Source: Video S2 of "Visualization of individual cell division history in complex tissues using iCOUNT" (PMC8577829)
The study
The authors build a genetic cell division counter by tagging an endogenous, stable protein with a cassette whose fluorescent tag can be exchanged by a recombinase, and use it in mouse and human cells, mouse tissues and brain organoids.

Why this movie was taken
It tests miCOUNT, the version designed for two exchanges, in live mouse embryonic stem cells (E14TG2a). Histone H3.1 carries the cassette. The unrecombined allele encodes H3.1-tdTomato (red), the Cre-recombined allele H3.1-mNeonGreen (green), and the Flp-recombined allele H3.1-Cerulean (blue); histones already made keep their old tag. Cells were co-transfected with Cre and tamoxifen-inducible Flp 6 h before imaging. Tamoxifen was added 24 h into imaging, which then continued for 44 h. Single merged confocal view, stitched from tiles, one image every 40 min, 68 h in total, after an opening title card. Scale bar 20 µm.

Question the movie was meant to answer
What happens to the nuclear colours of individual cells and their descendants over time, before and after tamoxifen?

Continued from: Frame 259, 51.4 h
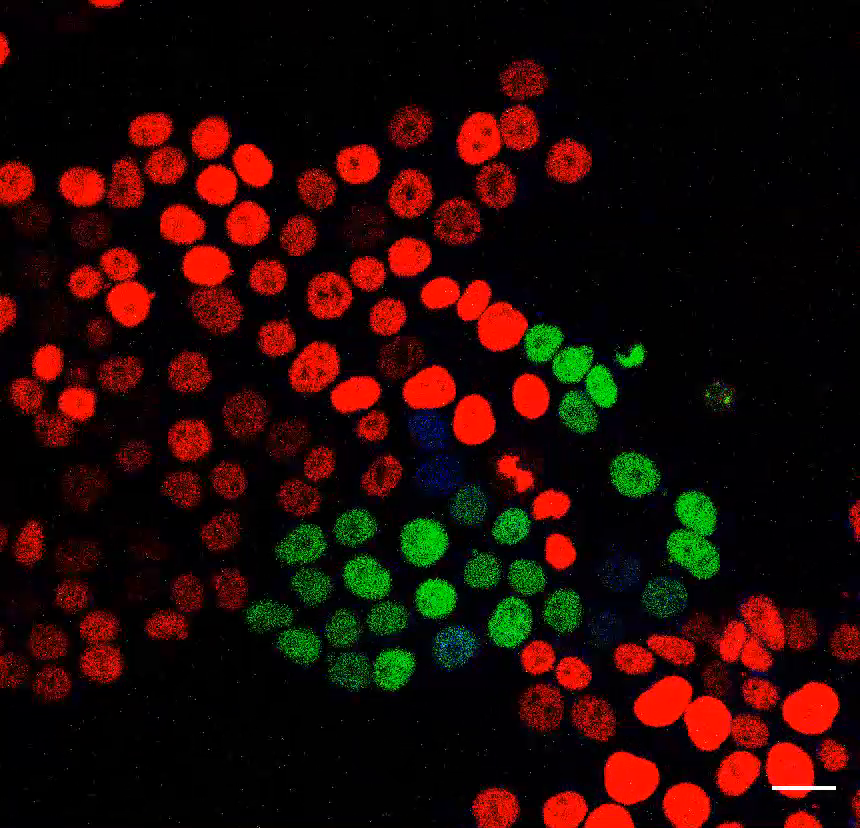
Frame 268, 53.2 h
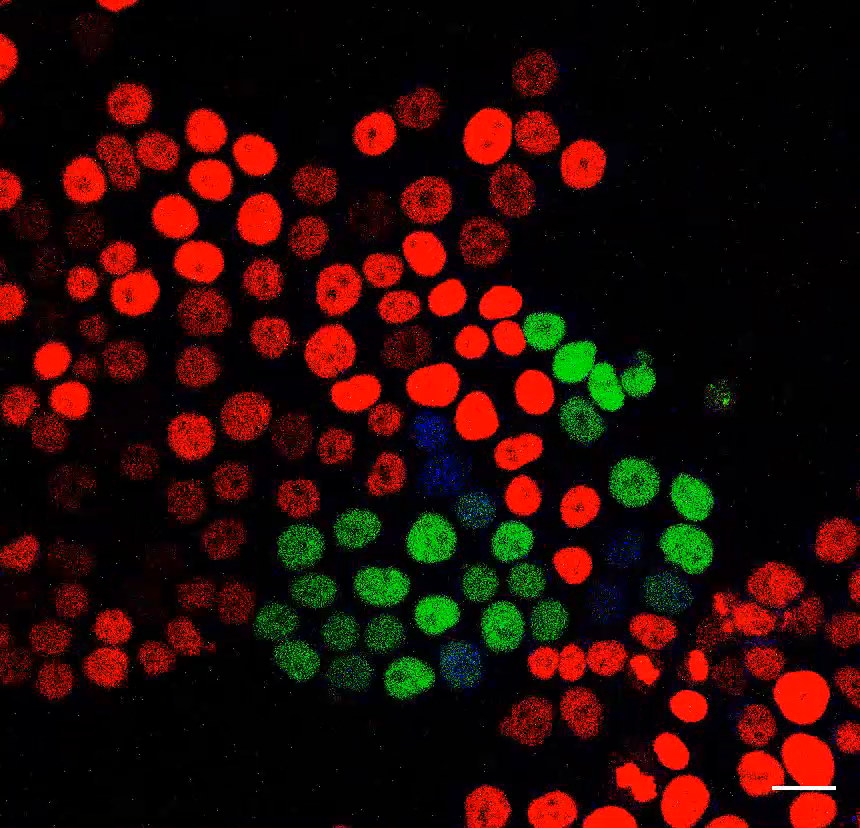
The second count is spreading as more cells of the mNeonGreen clone load H3.1-Cerulean in interphase. The fifth cell, just below the first Cerulean pair, goes from roughly half as much Cerulean as mNeonGreen signal to about equal, the third and fourth move further toward Cerulean, and a probable sixth in the outer arm begins to gain it, none of them visibly dividing. The first pair keeps brightening and shows little mNeonGreen in each nucleus. Summed over the two sisters, mNeonGreen still roughly matches what their mother carried, so it has been shared and spread rather than lost. The later-born pair remains dim. This still fits staggered Flp recombination or S-phase entry, with new histone diluting the old.

The rest of the clone stays mainly in interphase, some 6 to 9 h after birth. The crescent at its outer edge gives way to a round mNeonGreen nucleus with a faint companion. That could be mitosis with one daughter partly out of focus, but the cell condensed only about 5 h after its apparent birth, so premature condensation or injury remains possible.

Unrecombined cells divide repeatedly. Of three large, very bright neighbours, one passes through an irregular condensed figure to two daughters, another has apparently separated its chromosomes, and the third has just condensed. All keep only tdTomato, so these mitoses change no label.

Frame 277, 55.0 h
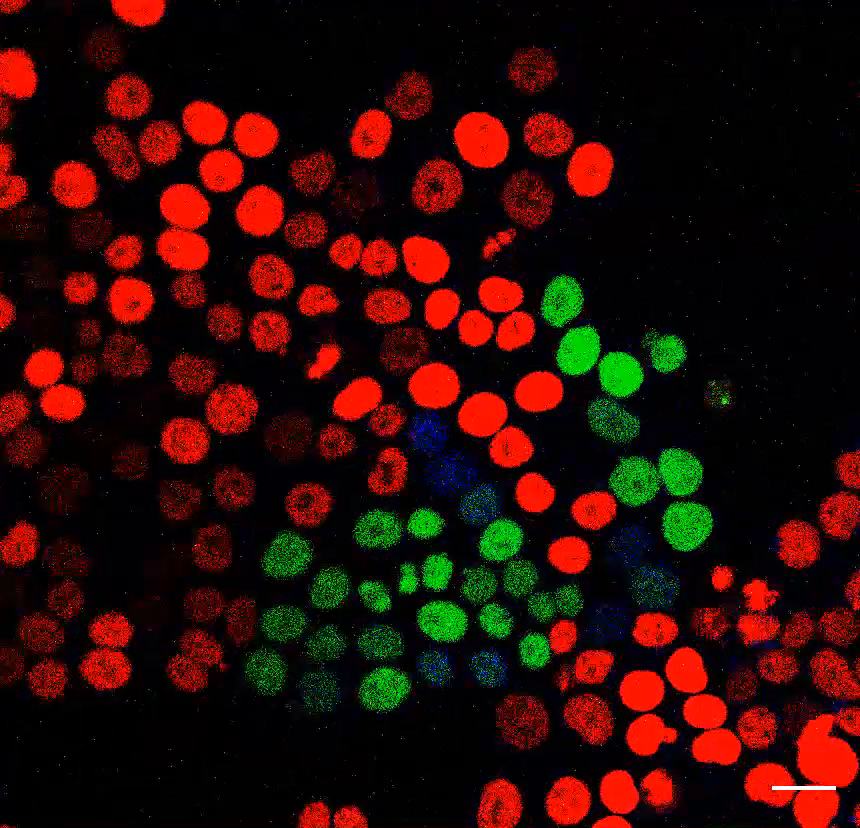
The third cell in the second count now divides, showing that mitosis passes on a half-converted histone mixture. Its interphase nucleus becomes a compact plate by 53.8 h and two daughters by 54.4 h, both carrying mNeonGreen and Cerulean in similar proportion. Cerulean had appeared at about 47.5 to 48 h, so this cell began recoding some 6 to 7 h before dividing, again placing the label change in interphase.

The mNeonGreen clone starts another mitotic wave: one cell is condensed at 53.8 h, several more divide by 54.4 h, and small daughter nuclei follow by 55.0 h. Most were born between 45 and 48 h, which gives cycles of about 9 to 11 h by image count, with some synchrony remaining. The probable sixth cell, in the clone's outer arm, gains Cerulean further; neither older Cerulean pair has divided.

Unrecombined mitoses still yield only tdTomato. One bright nucleus carries a small chromatin bud from 53.8 h onward, possibly left by imperfect chromosome segregation.

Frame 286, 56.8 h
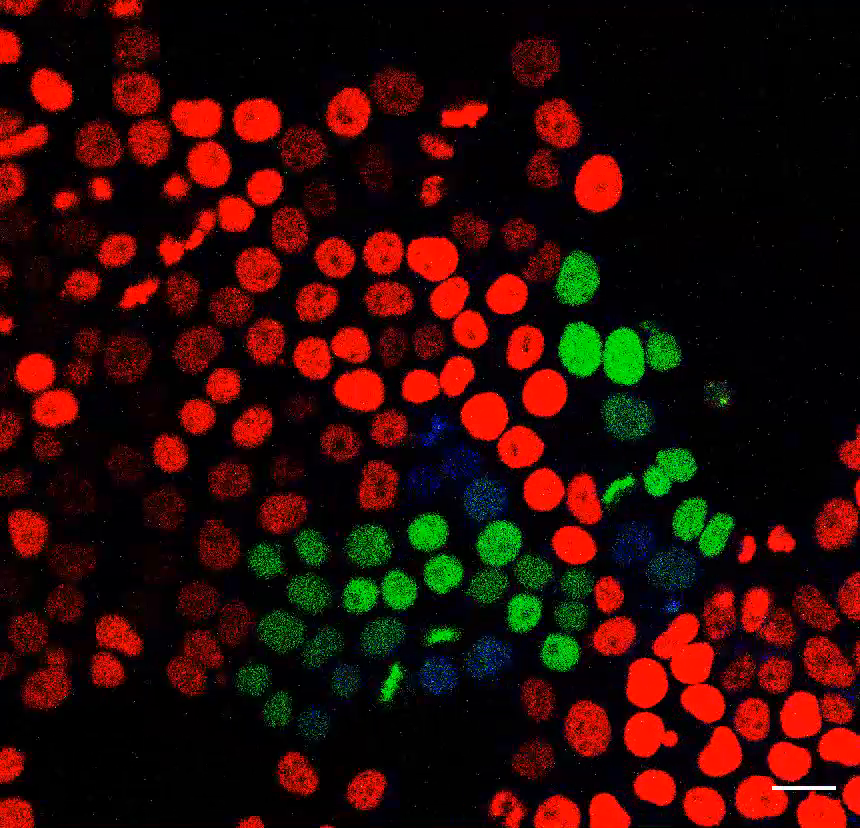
The first Cerulean pair now completes a full cycle after switching. Born at about 46.3 h, one sister has split into two faint Cerulean nuclei by 56.2 h, while the other is only condensing at 56.8 h, so sisters drift apart by up to an hour. In the later-born pair, one round nucleus gives way to a small compact Cerulean mass, possibly dividing.

The third cell's daughters grow and shift further toward Cerulean within about 2 h of birth. Mouse ES cells are known for a short G1, so new S-phase loading is plausible. Another mixed cell, at the clone's lower edge, condenses at 55.6 h and leaves two equally mixed daughters.

The mNeonGreen wave continues: three outer-arm neighbours enter mitosis within about an hour. Two have divided, and the third still holds a plate.

Among unrecombined cells, one passes from interphase through a ragged condensed figure to two tdTomato daughters within about 1.2 h. The budded nucleus keeps its bud.

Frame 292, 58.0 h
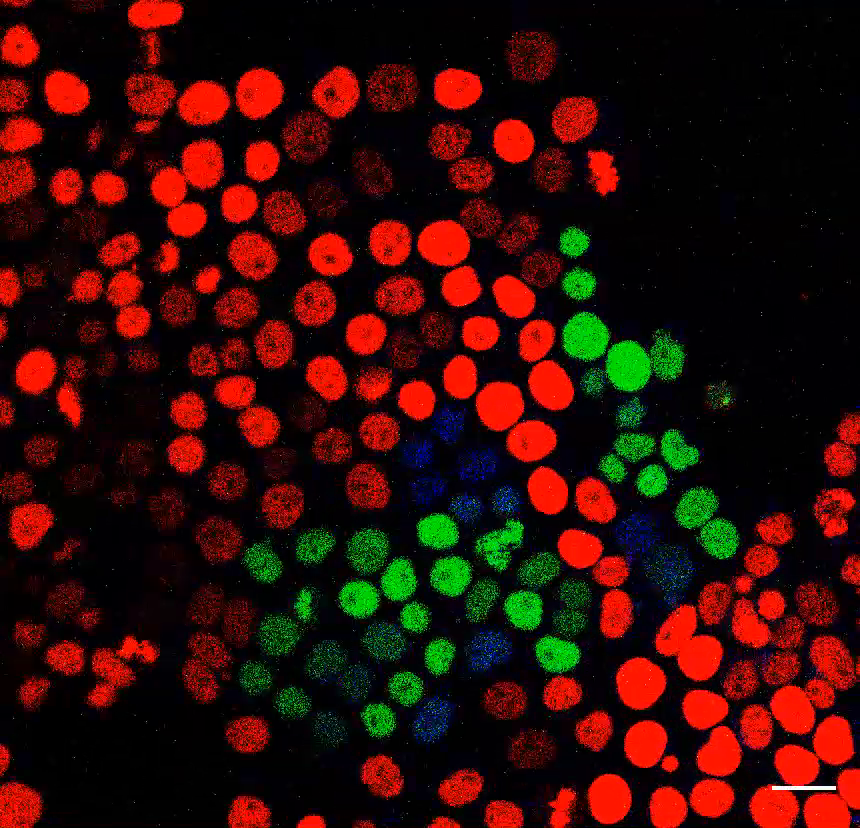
The second count now survives a further round of division. The first Cerulean pair has become four faint nuclei: the sister that was condensing at 56.8 h has split, so the two members complete cycles of about 11 and 13 h by image count. The fifth recoding cell, just below them, compacts into a plate by 57.4 h and leaves two equally mixed daughters by 58.0 h, as expected when mitosis shares histone without recoding it. The sixth cell, in the outer arm, also gives way to two small mixed nuclei. The third cell's daughters remain in interphase, shifted towards Cerulean by continued loading. One lower clone nucleus may be starting that shift.

The mNeonGreen wave continues: three plates resolve into daughters, an outer nucleus condenses and splits within two image steps, and another is now condensing. The compact mass beside the later Cerulean pair becomes fainter without clear daughters.

Unrecombined divisions still give only tdTomato. The chromatin bud now sits apart from its nucleus, probably as a micronucleus.

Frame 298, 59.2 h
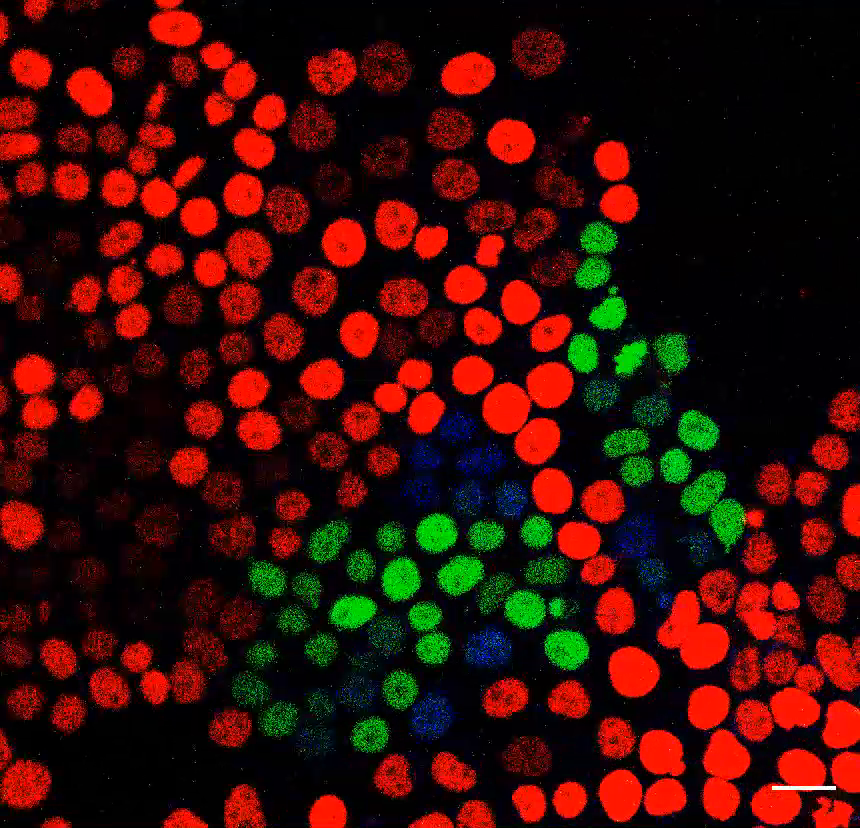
Mitosis now divides another half-recoded cell. A mixed nucleus near the later Cerulean pair, probably the fourth cell of the second count, becomes ragged and condensed by 58.6 h and leaves two small daughters by 59.2 h, both holding mNeonGreen and Cerulean. Recoding began about 8 to 9 h earlier, again in interphase. The sixth cell's small daughters have expanded in the outer arm and look more mixed, confirming its switch. The first pair's four descendants stay faint, as expected before substantial new H3.1 loading.

The mNeonGreen wave is still spreading. One of two bright outer-arm neighbours goes from interphase to separated chromosomes between consecutive images, while the other forms a plate only by 59.2 h. The ragged cell in the central clone also yields two mNeonGreen daughters.

Among unrecombined cells, the plate at the colony tip and a large bright nucleus each give two tdTomato daughters. The supposed micronucleus touches its nucleus again, so it may still be a tethered bud.

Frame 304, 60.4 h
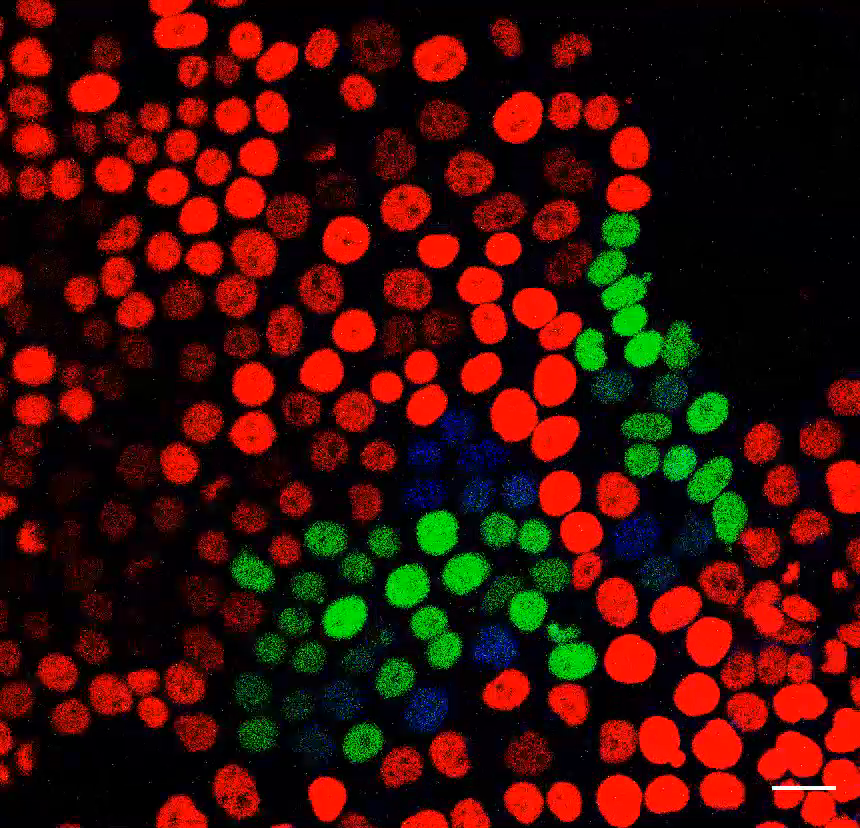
The second count advances mainly through interphase loading. The sixth cell's two daughters in the outer arm shift further from mNeonGreen toward H3.1-Cerulean without dividing, as do the fifth cell's daughters beside the first Cerulean group, born by 58.0 h. Such early change fits the short G1 of mouse ES cells, so they are probably already in S phase. The first pair's descendants remain faint.

Mitosis copies labels at both ends of the clone. The lower nucleus suspected of starting to switch at 58.0 h forms a plate carrying both mNeonGreen and Cerulean at 59.8 h, followed by small mixed nuclei in its place at 60.4 h. In the outer arm, the mNeonGreen plate resolves into two bright daughters by 59.8 h, and a neighbouring mNeonGreen nucleus keeps a small chromatin bud, possibly a segregation error. Several large, bright central nuclei are still undivided, perhaps in G2, so the clone's synchrony is loosening.

Among unrecombined cells, a dim interphase nucleus near the colony edge forms a plate by 59.8 h and separates into two tdTomato masses by 60.4 h; another nearby also divides. The earlier budded nucleus keeps its bud attached, favouring a tether over a free micronucleus.

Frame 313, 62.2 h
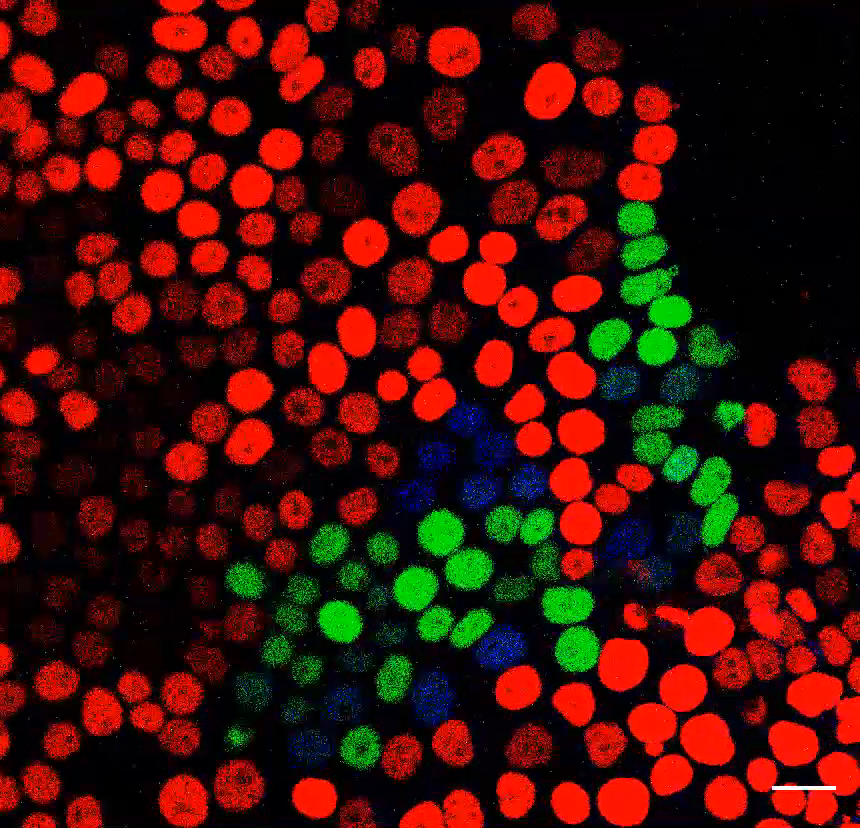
The second count moves on through interphase loading, while mitosis in neighbouring cells leaves labels unchanged. Two Cerulean-positive nuclei in the lower clone enlarge with little mNeonGreen left, and a mixed neighbour shifts toward Cerulean, none of them dividing. The sixth cell's daughters also look more recoded. A bright mNeonGreen nucleus just below them carries some Cerulean, so it may be another late Flp switch.

The four large, bright mNeonGreen nuclei in the central clone stay undivided, so G2 remains plausible. By 62.2 h, one mNeonGreen nucleus in the outer arm and one at the clone's lower edge have become small and compact, probably entering mitosis.

Unrecombined divisions are clearer. Two dim nuclei form plates by 61.0 h, and each has two tdTomato daughters by 61.6 h. A bright cell beside the first Cerulean group condenses, separates and leaves two bright daughters by 62.2 h. Dim mothers yield dim daughters and bright mothers bright ones, so brightness among these unrecombined cells is not a division count.

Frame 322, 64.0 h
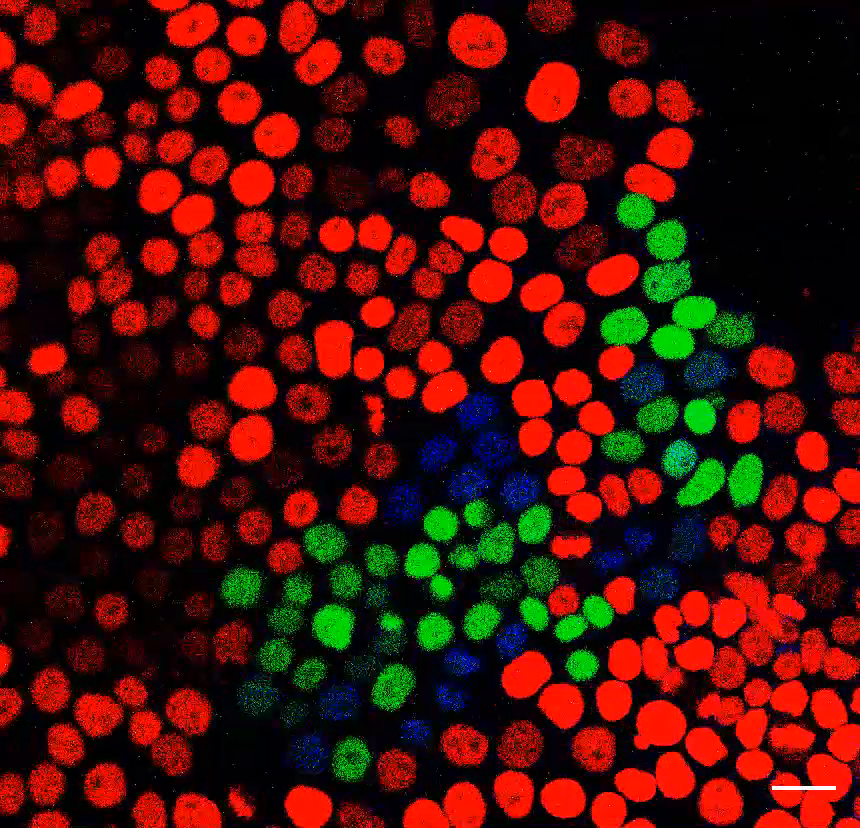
Mitosis now reaches cells whose second count is nearly complete. The two large Cerulean-positive nuclei in the lower clone condense together by 63.4 h and leave four small daughters by 64.0 h. They are the sister daughters of the third cell, born at 54.4 h, so their cycle is about 10 h by image count. Another, beside the unrecombined column, also becomes two: it is one of the later Cerulean pair, born at 47.9 h, and has gone about 18 h without dividing, so cycle length varies widely even among Cerulean cells. Each daughter set carries mainly H3.1-Cerulean, so division shares out label that earlier loading had already shifted. The first Cerulean group stays in interphase.

The G2 reading for the large central mNeonGreen nuclei holds: at least two have apparently divided, while one remains large. Two neighbours at the clone's right edge pass from interphase to four mNeonGreen daughters. The suspected late Flp switch in the outer arm gains Cerulean without dividing, strengthening that case.

The compact nucleus in the outer arm became round and bright with a faint companion, so it may have divided with one daughter out of focus, or shed a fragment. The lower-edge one vanished, through defocus or death. Several bright unrecombined neighbours in the column divide almost together, keeping only tdTomato.

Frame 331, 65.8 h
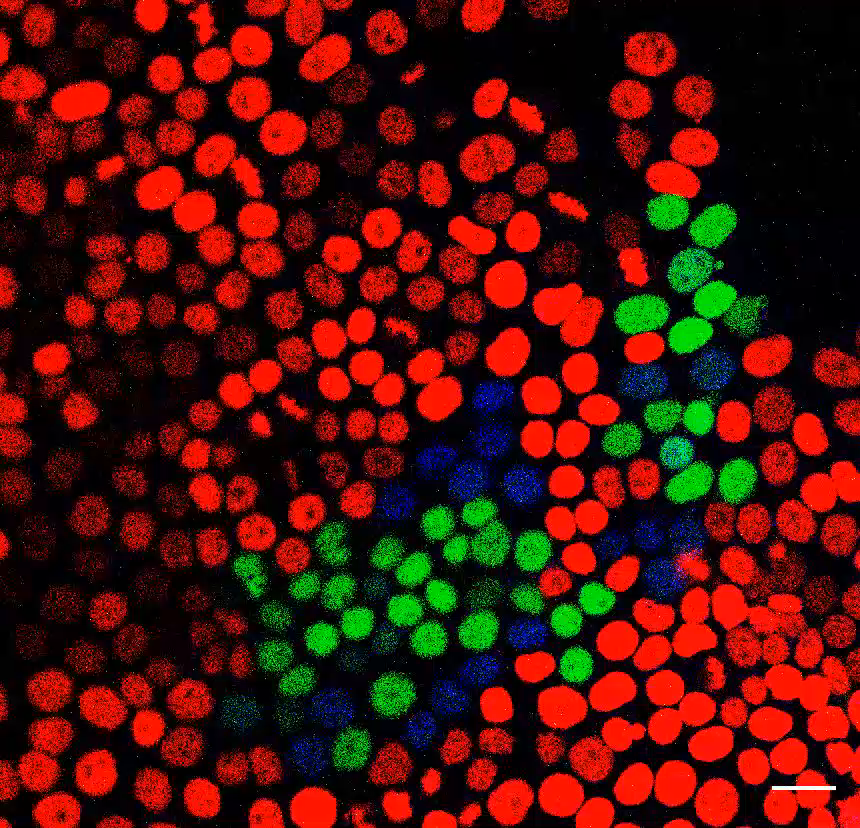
Late switching continues without division: in the outer arm, the mNeonGreen nucleus carrying a chromatin bud now gains H3.1-Cerulean while staying in interphase. It is probably another late Flp recombination or S-phase entry, and the bud evidently does not block new histone loading. The four lower-clone Cerulean daughters expand and keep their label as their chromatin decondenses. The first Cerulean group remains at six interphase nuclei.

The last large central mNeonGreen nucleus forms a plate by 64.6 h and leaves two same-label daughters by 65.2 h, completing the case that these cells were in G2.

Unrecombined neighbours show successive mitotic stages. One dim nucleus develops coarse chromatin threads, as in prophase, and has apparently divided within about 40 min. Of two dim neighbours, one separates its chromosomes by 65.2 h, while the other reaches a plate only at 65.8 h. All keep only tdTomato, so division without a switched allele still leaves no colour record.

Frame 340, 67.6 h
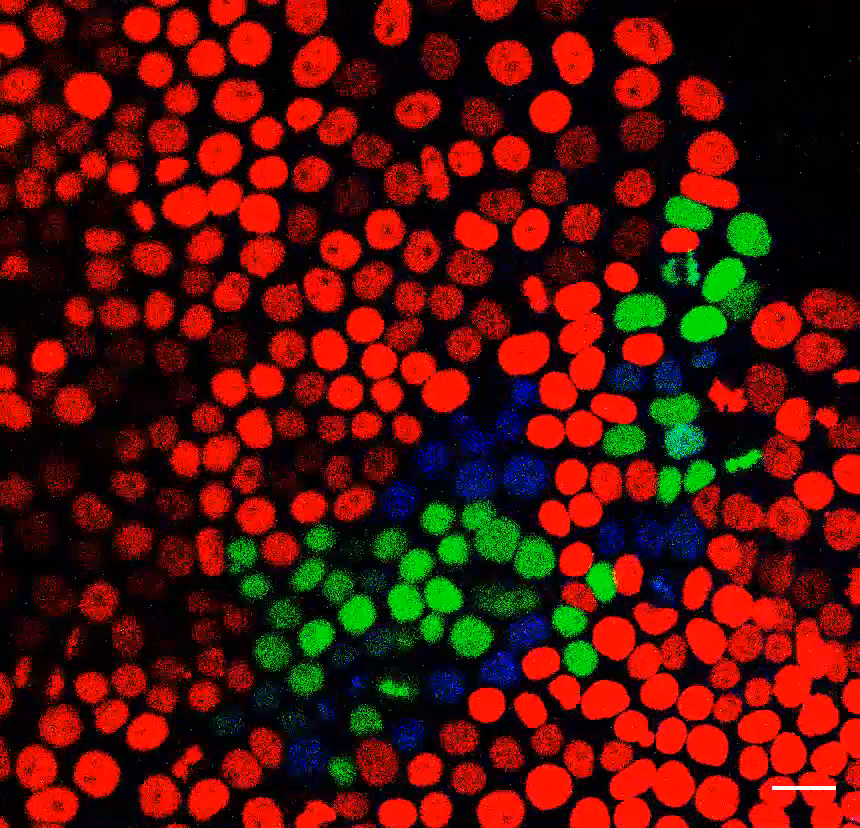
Mitosis now reaches several twice-recombined cells, and Cerulean passes to another generation. The sixth cell's two daughters, in the outer arm, divide about 40 min apart. One forms a plate by 66.4 h and two daughters by 67.0 h; the other is condensed by then and leaves at least one small Cerulean daughter in focus. Born by about 58 h, they took about 9 to 10 h by image count. The first Cerulean group rises from six to about eight nuclei, so some have probably divided, and one of the fourth cell's daughters is condensing.

The late-switching nucleus with the bud gains Cerulean until 67.0 h, then separates two mixed chromatin masses by 67.6 h. It divides only some 4 to 5 h after recoding became visible, so loading probably began late in S phase. Of two neighbouring mNeonGreen cells, one leaves two daughters while the other reaches a plate.

A bright unrecombined nucleus becomes ring-like, then a plate, still holding only tdTomato. To the end, labels change in interphase and division shares them out.

